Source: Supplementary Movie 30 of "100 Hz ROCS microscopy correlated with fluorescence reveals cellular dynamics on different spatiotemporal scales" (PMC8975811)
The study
The authors develop rotating coherent scattering (ROCS) microscopy, a fast label-free method that images laser light scattered by cell structures, combine it with fluorescence, and test it on several living-cell systems.

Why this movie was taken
It belongs to the part on LecA, a lectin of the bacterium Pseudomonas aeruginosa that binds the host glycolipid Gb3. Living H1299 human lung carcinoma cells received Cy5-labelled LecA (minutes before filming; exact delay for this movie unclear). Both panels use evanescent (TIR) illumination, so mainly the cell cortex near the coverslip is seen. Left: ROCS difference images (recorded at 100 Hz, no label). Right: TIRF difference images of Cy5-LecA (recorded at 2 Hz, 50 ms exposure). Each shows one image minus an earlier one: grey is no change, white is signal gained, black is signal lost. The interval subtracted is not stated. The printed clock runs from 0 to 16.96 s, about 0.04 s per frame. No scale bar.

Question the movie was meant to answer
Where and how do the LecA signal and the cell cortex change over time, and are the two related?

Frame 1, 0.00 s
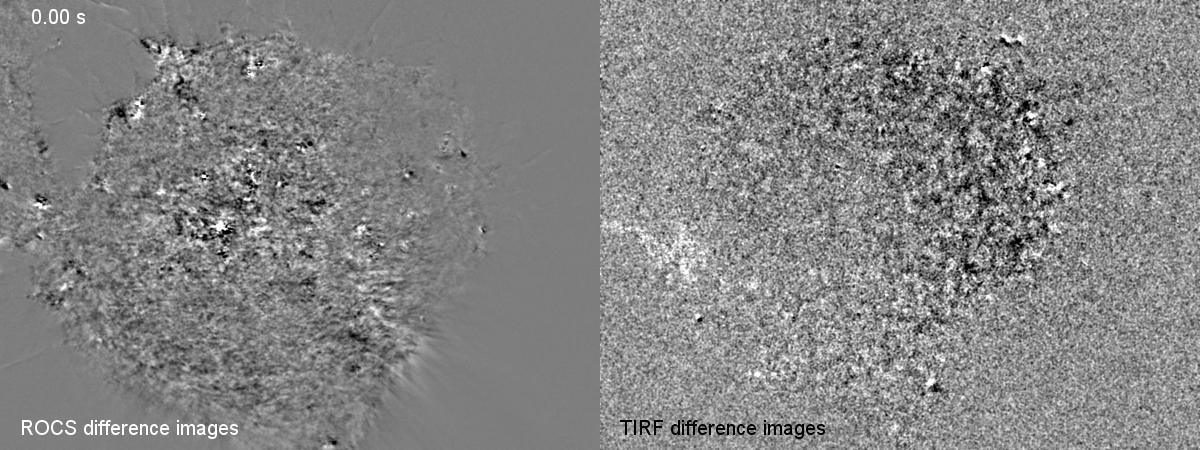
The system is the underside of a living H1299 lung carcinoma cell: a plasma membrane over an actin cortex, pressed against glass. Its outer leaflet carries the glycolipid Gb3, whose terminal galactose is the ligand for LecA. LecA is a tetramer with one galactose site per subunit, so one lectin can crosslink several Gb3 molecules; in other work, such clustering bends membrane inward and helps engulf whole bacteria (PMC8350385). The experiment asks whether LecA redistribution and cortical movement coincide in place and time.

The cortex is already restless. Each scattering image shows only about 10 ms of change, so it favours fast motion, whereas each LecA image shows about 0.5 s. Scattering changes most in coarse grains beneath the cell centre and at a few spots along the margin near the neighbouring cell. Fine blurred streaks fan outward past part of the opposite edge, probably protrusions or folds lying slightly out of focus.

Cy5-LecA is losing signal mainly over the flank away from the neighbour, in a mottled patch mixed with small gains, and gaining where the two cells meet. Paired gain and loss spots suggest that some clusters shifted sideways. The broader loss could reflect bleaching, uptake, unbinding or membrane lifting out of the evanescent field, though bleaching alone would not explain the gains. The strongest cortical and LecA changes do not coincide here; one frame cannot show whether they are linked.

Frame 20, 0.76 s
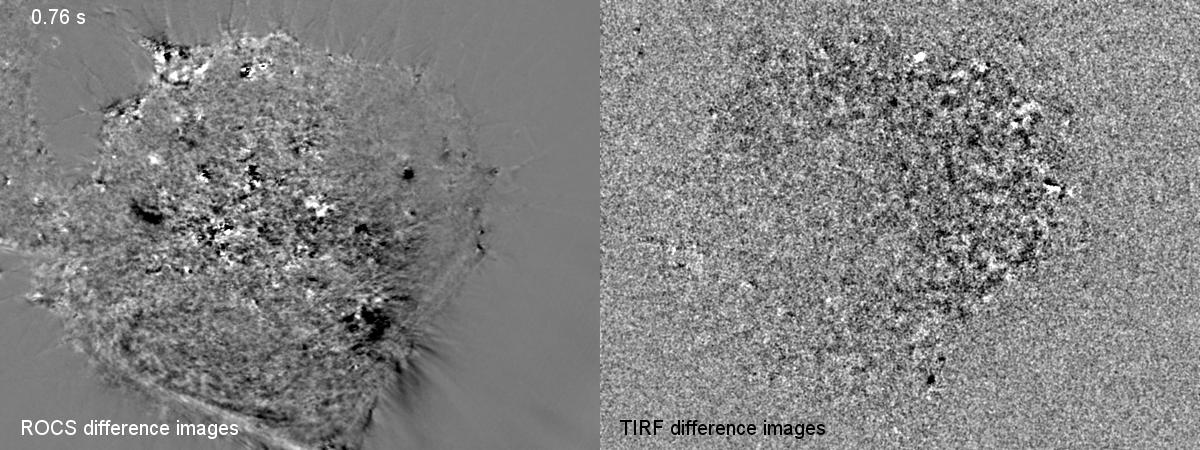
The cortex is rearranging faster than the LecA images can follow. Where radial streaks converge on the margin away from the neighbour, one patch gains scattering near 0.40 s, turns mixed, quiets, then loses it strongly by 0.76 s. A rise and fall this fast fits membrane and cortex fluctuating against the glass, or vesicles moving just above it, better than steady actin flow, though scattering alone cannot tell these apart. The central grains keep changing too. At 0.76 s the whole margin and its thin filopodia also stand out, so a small whole-field shift or dip in illumination may inflate that last loss.

LecA updates only once, at 0.52 s. The neighbour contact is now almost neutral. Because each LecA image shows only the latest half second, this means that its gain has stopped, not that the added signal has gone. Mottled net loss continues over the far flank at about the same rate, with gains scattered along its rim. The cortical hotspot borders this loss region but does not match it, so coupling remains unproven.

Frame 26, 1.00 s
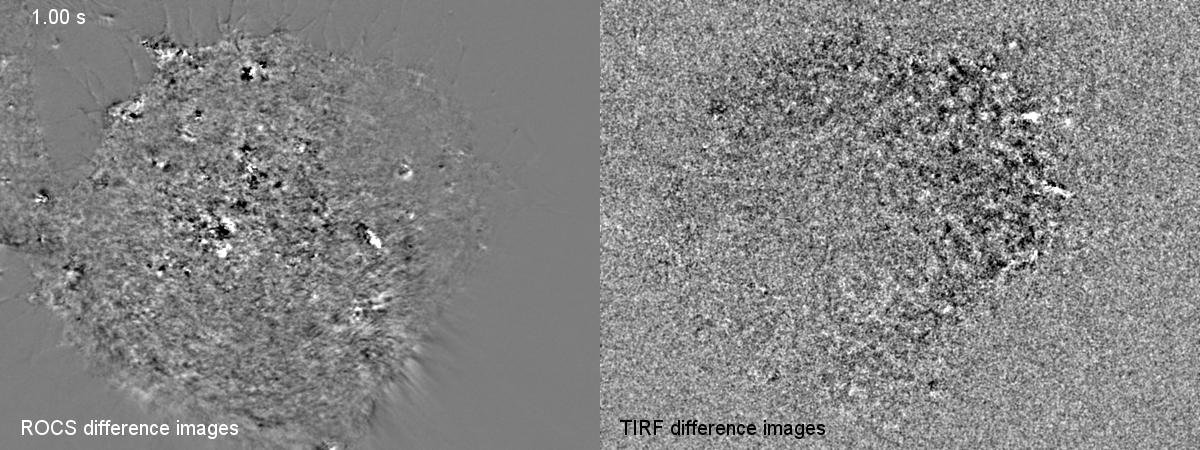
The cortex keeps fluctuating about fixed sites rather than moving steadily one way. The far-margin hotspot loses scattering at 0.76 s, gains at 0.84, loses again at 0.88, and by 1.00 s is reduced to weak mixed streaks, so its strong 0.76 s loss was not lasting retraction. The margin darkens with it at 0.88 s, so part of this may be a whole-field shift. A compact spot near the far flank also flips sign in place, as a tethered vesicle or patch of membrane bobbing in the evanescent field might. Another, above the hotspot, ends as an adjoining loss-gain pair, suggesting a small scatterer shifted sideways.

LecA updates only at 1.00 s. Loss again covers the same flank, probably where most lectin is bound, so bleaching or uptake could both contribute. A rim gain recurs as a short streak, perhaps a cluster moving or growing. The cortex is quiet there, so the two signals still show no clear match.

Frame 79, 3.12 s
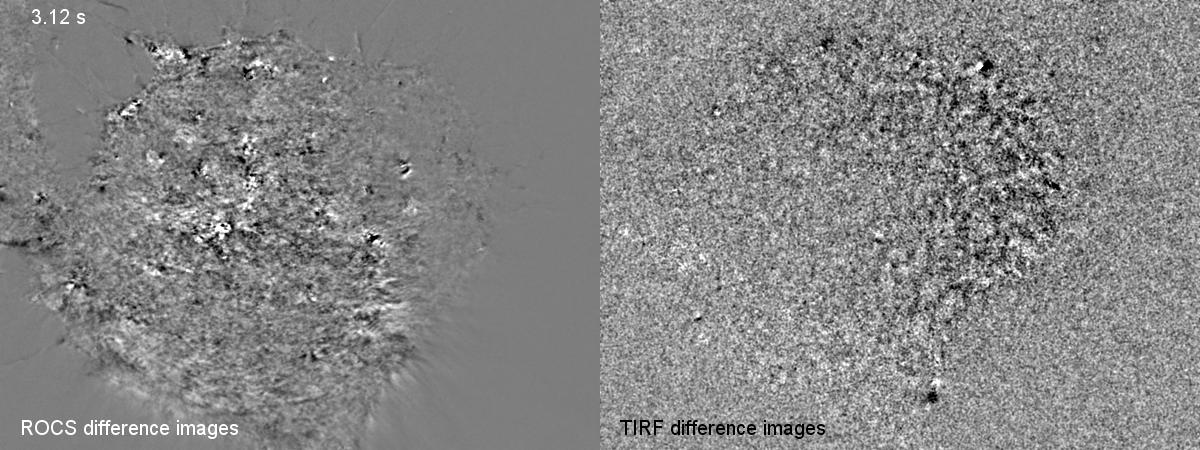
The cortex keeps flickering in place, while LecA shows local gains and losses over a continuing decline. The grains beneath the cell centre mostly lose scattering at 1.72 s and mostly gain it at 3.12 s; the far-margin hotspot gains at 1.72 s, loses at 2.40 s and is weak and mixed by 3.12 s. These are momentary steps, not a slow fall and recovery, and they suggest cortex and vesicles fluctuating around anchored positions. No sustained retraction is visible.

LecA updates four times. The neighbour contact gains at 1.52 s, loses at 2.00 and 2.52 s, then gains again at 3.00 s. At 2.52 s the whole underside dims, including the centre, so a shared change in membrane height, focus or illumination probably contributes. The rim streak gains strongly at 1.52 s and slightly at the next two updates, then loses only part of this at 3.00 s, so a growing or arriving cluster remains possible. On the flank, a gain at 2.52 s becomes adjoining loss and gain at 3.00 s, as expected if a cluster shifted sideways; a similar pair appears at the lower margin.

The broader flank loss remains compatible with bleaching, uptake or unbinding. It does not follow the cortical reversals, so coupling remains undemonstrated.

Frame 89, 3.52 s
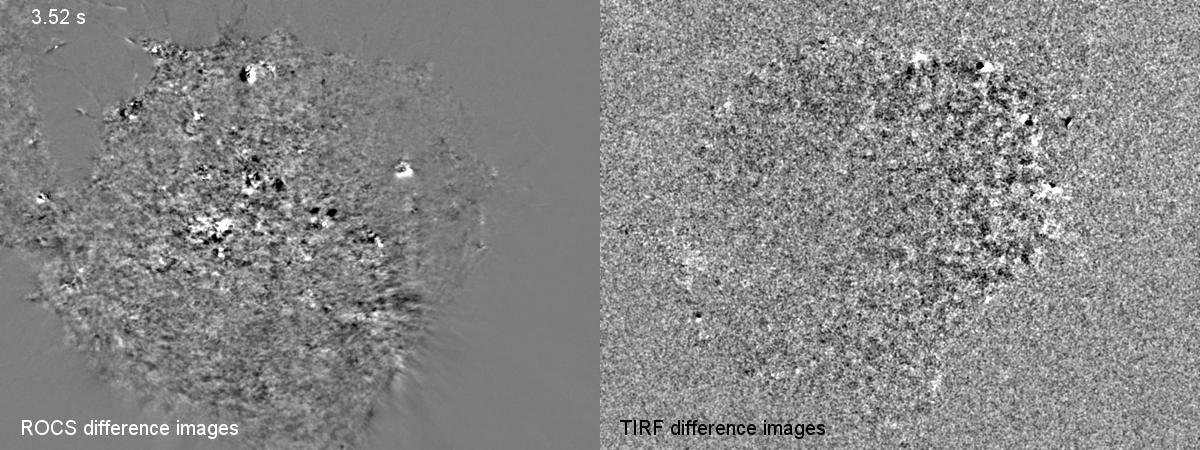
The cortex is still jittering around the same sites, now with very brief events. A compact scatterer left of the cell centre gains signal at 3.20 s and loses it at nearly the same place by 3.24 s, as if a vesicle or membrane patch briefly entered the evanescent field. The central grains lose signal at 3.24 s, then regain it by 3.32 s. The tethered spot near the far flank darkens at 3.20 s, turns weak and mixed, then brightens strongly by 3.52 s, extending its earlier reversals.

LecA updates only at 3.52 s. Mottled loss persists across the far flank, but new gains appear along its outer rim, some beside loss spots. This suggests clusters shifting sideways or rim membrane settling closer to the glass; bleaching cannot produce gains. The strong loss spot at the lower margin is gone, so that change was a discrete step.

The brightening cortical spot lies inward of the nearest rim gain, and the cortex beneath that gain is quiet, so this is proximity without demonstrated coupling.

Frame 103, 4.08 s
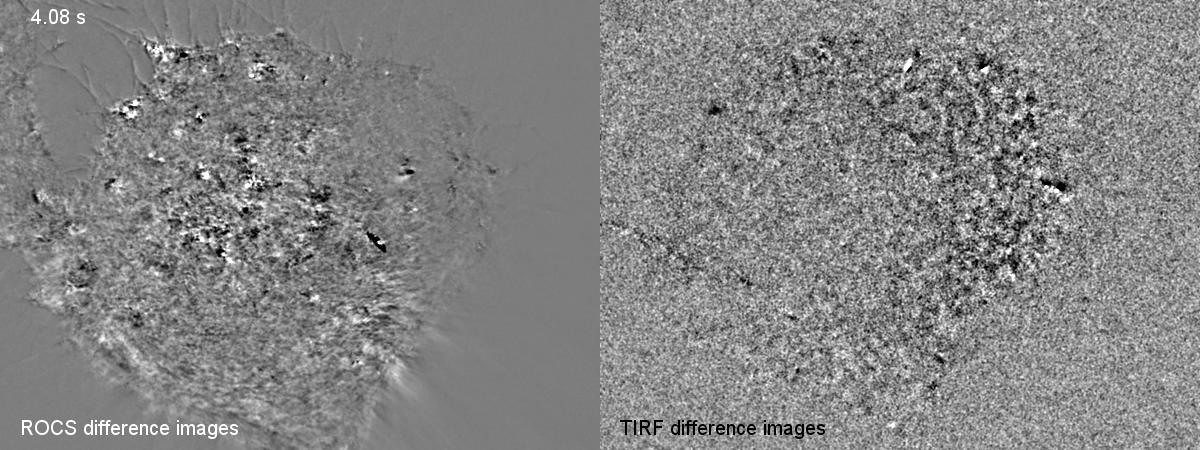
The cortex produces short-lived scattering events while its anchored sites keep fluctuating. Between the centre and the neighbour-facing margin, a ringed patch appears at 3.88 s and is gone by 4.00 s. A separate faint spot opens into a small ring at 4.00 s, then nearly vanishes by 4.08 s. These could be vesicles or membrane bulges briefly nearing the glass; interference can create rings, so they do not establish fusion or uptake. The far-margin hotspot flares at 4.00 s, then weakens, while the tethered spot goes from gain to loss and ends weakly mixed.

LecA updates at 4.00 s. The rim sites largely stop gaining but keep what they gained at 3.52 s, above mottled flank loss; a loss-gain pair at the far rim is consistent with a shifting cluster. Loss also lines the neighbour contact, where there had been gain at 3.00 s. A compact LecA site on the neighbour-facing margin loses strongly, close to an active cortical spot. It has lost signal at every update so far, so this is a continuing decline of a bright cluster rather than a new event. It is the nearest spatial match so far, but bleaching or uptake there could coincide with restless cortex by chance.

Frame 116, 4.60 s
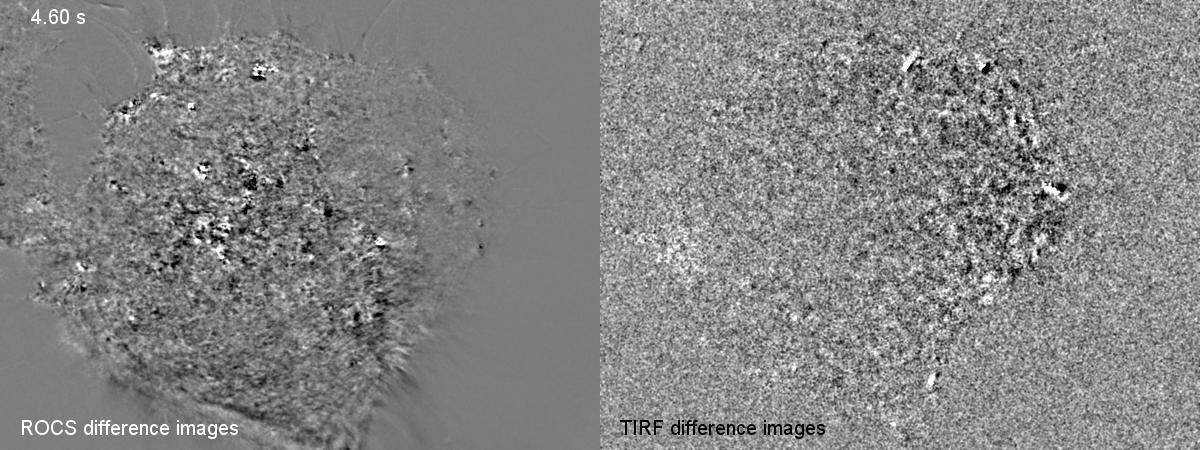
The cortex keeps flickering around anchored sites, while LecA changes direction at several places without losing its underlying decline on the far flank. The elongated scatterer above the far-margin hotspot darkens, turns mixed at 4.24 s, gains by 4.32 s and then weakens, as expected if a vesicle or membrane fold rocks in place. The hotspot gains at 4.16 s and loses by 4.44 s, while the central grains keep changing in mixed directions.

LecA updates at 4.52 s. The neighbour contact swings from loss to diffuse gain, and at the same update loss eases beneath the centre and along the margin far from the contact. This points to membrane height, focus or illumination changing across much of the underside, not to an event confined to the contact, even though compact cortical spots flare nearby. The far-rim pair is redrawn, with further gain at the tip of the rim, so that site goes on accumulating LecA, either by a cluster moving in or by membrane settling. The compact LecA loss on the neighbour-facing margin almost pauses for this update while cortical activity there continues, so the earlier match is not tight in time.

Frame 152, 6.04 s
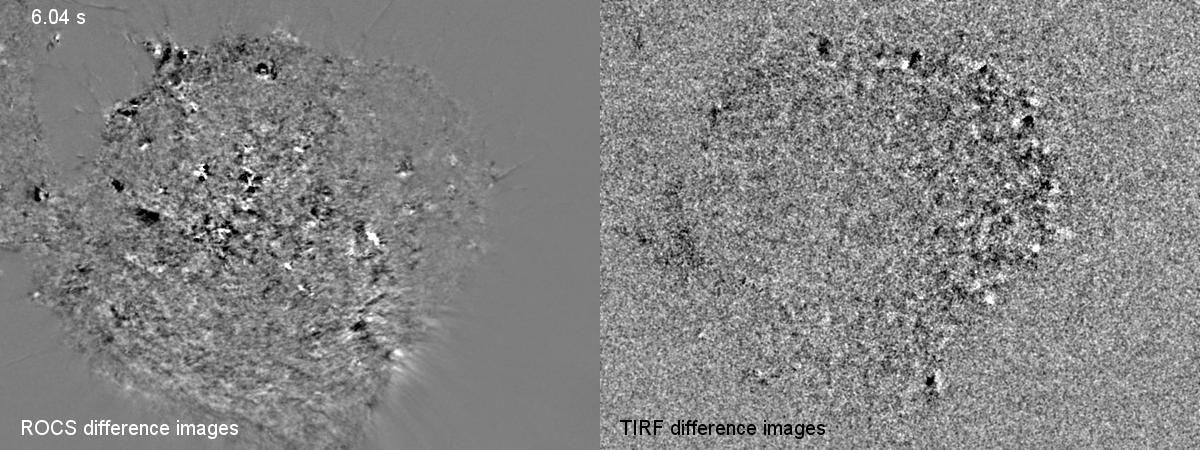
The cortex keeps fluctuating at the same anchored sites, with no sustained retraction visible. The far-margin hotspot gains at 4.84 s, breaks into parallel curved streaks at 5.08 s, loses strongly at 5.56 s and is mixed by 6.04 s. The streaks may be cortical fibres or folds shifting together, or interference between neighbouring scatterers. The elongated scatterer above flips sign independently at times: it loses while the hotspot gains at 4.84 s, so a uniform brightness change cannot explain both.

LecA at the neighbour contact goes from gain to weak loss by 5.00 s, is near-neutral at 5.52 s, then loses strongly at 6.00 s. The lower-margin gain fades to a loss-dominated spot. At 6.00 s losses also dot the upper margin and deepen beneath the centre; such a widespread change probably includes a slight focus, illumination or membrane-height shift, which therefore contributes to the contact loss too. The compact LecA site on the upper neighbour-facing margin resumes its decline, over scattering loss there. The spatial match returns, but that cortical site flickers continually and the LecA site keeps dimming across many updates, so coupling remains unproven.

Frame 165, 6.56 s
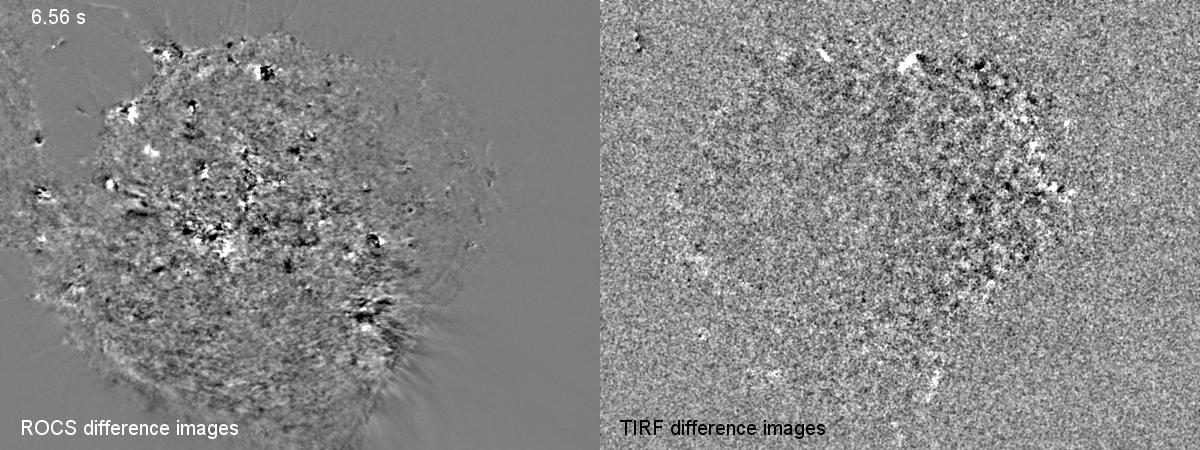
The cortex is producing brief, localised scattering bursts, while many of the LecA losses seen at 6.04 s prove reversible. Between the cell centre and the neighbour-facing margin, two compact sites gain strongly together at 6.12 s. The lower one, which was losing before, has fine parallel streaks beside it and fades to weak loss by 6.32 s. The upper one turns to loss by 6.20 s, fades, then gains again in place at 6.56 s, as expected from tethered vesicles or membrane patches moving vertically in the evanescent field.

LecA updates only at 6.56 s. The compact losses along the upper margin and at the lower margin become gains, and the neighbour contact shows weak gain. Membrane height changes, or the slight focus shift suggested earlier, explain this better than uptake or bleaching at those sites. Mottled loss persists on the far flank.

The cortical bursts have no LecA counterpart, and the match on the upper neighbour-facing margin has disappeared although the cortex still flickers there, again weakening the case for local coupling.

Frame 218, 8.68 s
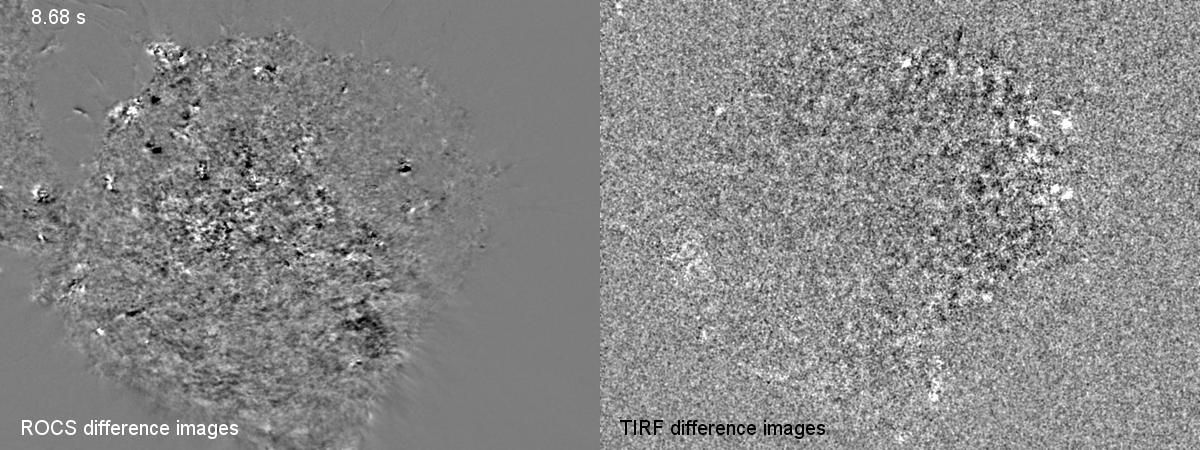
LecA builds up along the far rim in discrete steps. After loss at 7.00 s, a broad strip with an elongated streak brightens at 7.52 s. By 8.00 s most of the strip adds little more, but it does not give the signal back. The outermost spot gains at 7.52, 8.00 and 8.52 s in succession, and by 8.68 s a second gain lies below it. Clusters arriving or growing there would fit, as would rim membrane settling toward the glass and staying there; bleaching cannot produce it. Behind the rim the flank keeps dimming, now at roughly half its initial rate.

The cortex keeps reversing in place: the far-margin hotspot loses at 7.28 s, gains at 7.96 s and loses again at 8.68 s. The tethered far-flank scatterer flips from gain at 8.32 s to loss at 8.68 s, inward of the growing LecA spot, where fast cortical motion is weak.

At the neighbour contact, a cortical spot brightens at 8.32 s, and diffuse LecA gain appears nearby at 8.52 s. LecA loss eases beneath the centre between 7.52 and 8.00 s and stays low, so a shared focus, illumination or height change may again be involved, and LecA's slow sampling leaves their order uncertain.

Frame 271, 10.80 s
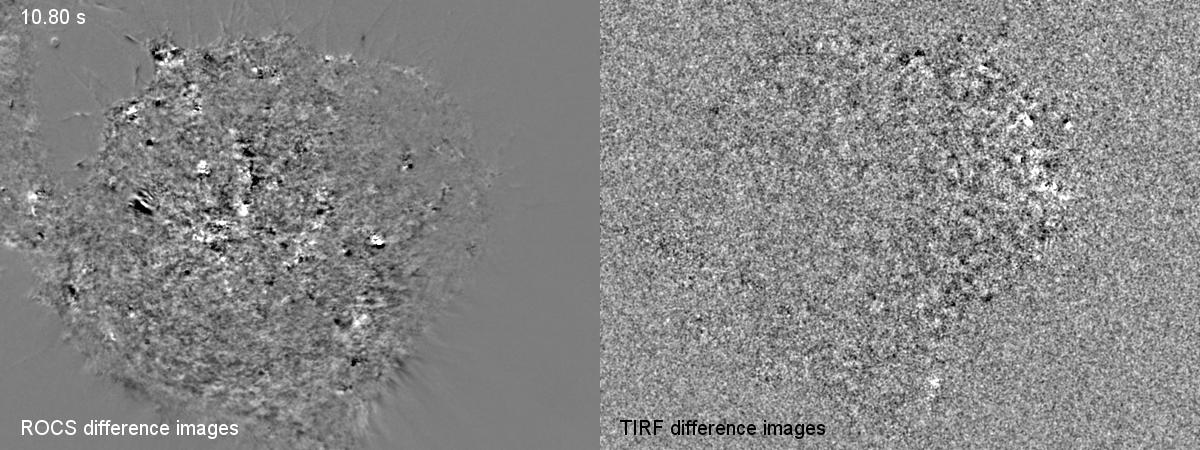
LecA at the far rim holds the signal it gained. The outermost spot dips at 9.00 s with gain just inward, but the dip is only about a tenth of what it had gained, and its level hardly changes through 10.52 s; a slight sideways shift of the cluster or a small height change would do. The streak at the rim's tip dims a little at 9.52 s, then grows again at 10.00 and 10.52 s, with gain spreading along the adjoining rim, while mottled flank loss continues.

At the neighbour contact, diffuse LecA gain at 9.52 s becomes patchy loss at 10.00 s. The centre and the margin far from the contact swing the same way, so membrane height, focus or illumination changing over much of the underside explains this better than an event at the contact. Cortical spots flare there at 9.40 s and look quiet at 10.08 s, which shows proximity only.

The far-margin hotspot bursts into radial streaks at 9.04 s, then weakens without an obvious LecA match. Beneath the centre, an elongated cortical track flips between loss and gain from frame to frame between 9.76 and 10.80 s, probably a fibre or row of vesicles jittering in place. From about 10.44 s the scatterer between the cell centre and the neighbour-facing margin becomes clearly more active. No LecA change accompanies it.

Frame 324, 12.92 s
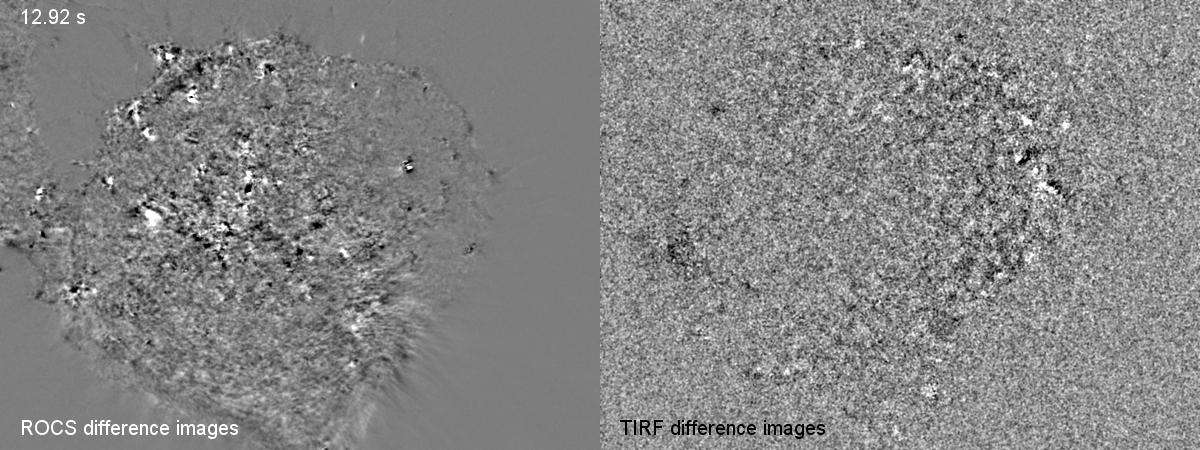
The most active cortical site now lies between the cell centre and the neighbour-facing margin, where a scatterer with fine parallel streaks beside it, near the burst seen at 6.12 s, changes sign without travelling. It flips within a single 40 ms frame interval: loss at 11.88 s, gain at 11.92 s, loss again at 11.96 s. Gains dominate for a few tenths of a second around 12.12 to 12.40 s, then the signs mix again. A tethered vesicle or membrane fold rocking in the evanescent field fits; the streaks may be interference rather than fibres. LecA shows no comparable change there.

LecA gains together at the far rim, lower margin and neighbour contact at 11.52 s, when flank loss is also unusually small. By 12.52 s the contact shows a compact loss and the far flank is again losing. This near-synchrony strengthens the case for a shared height, focus or illumination change. The rim, however, keeps most of its added signal through 12.52 s, so it accumulates LecA beyond the shared swings; adjoining loss-gain pairs from 12.00 s suggest that clusters also shifted locally.

The far-margin hotspot alternates and ends as radial streaks, away from these rim pairs, so coupling remains undemonstrated.

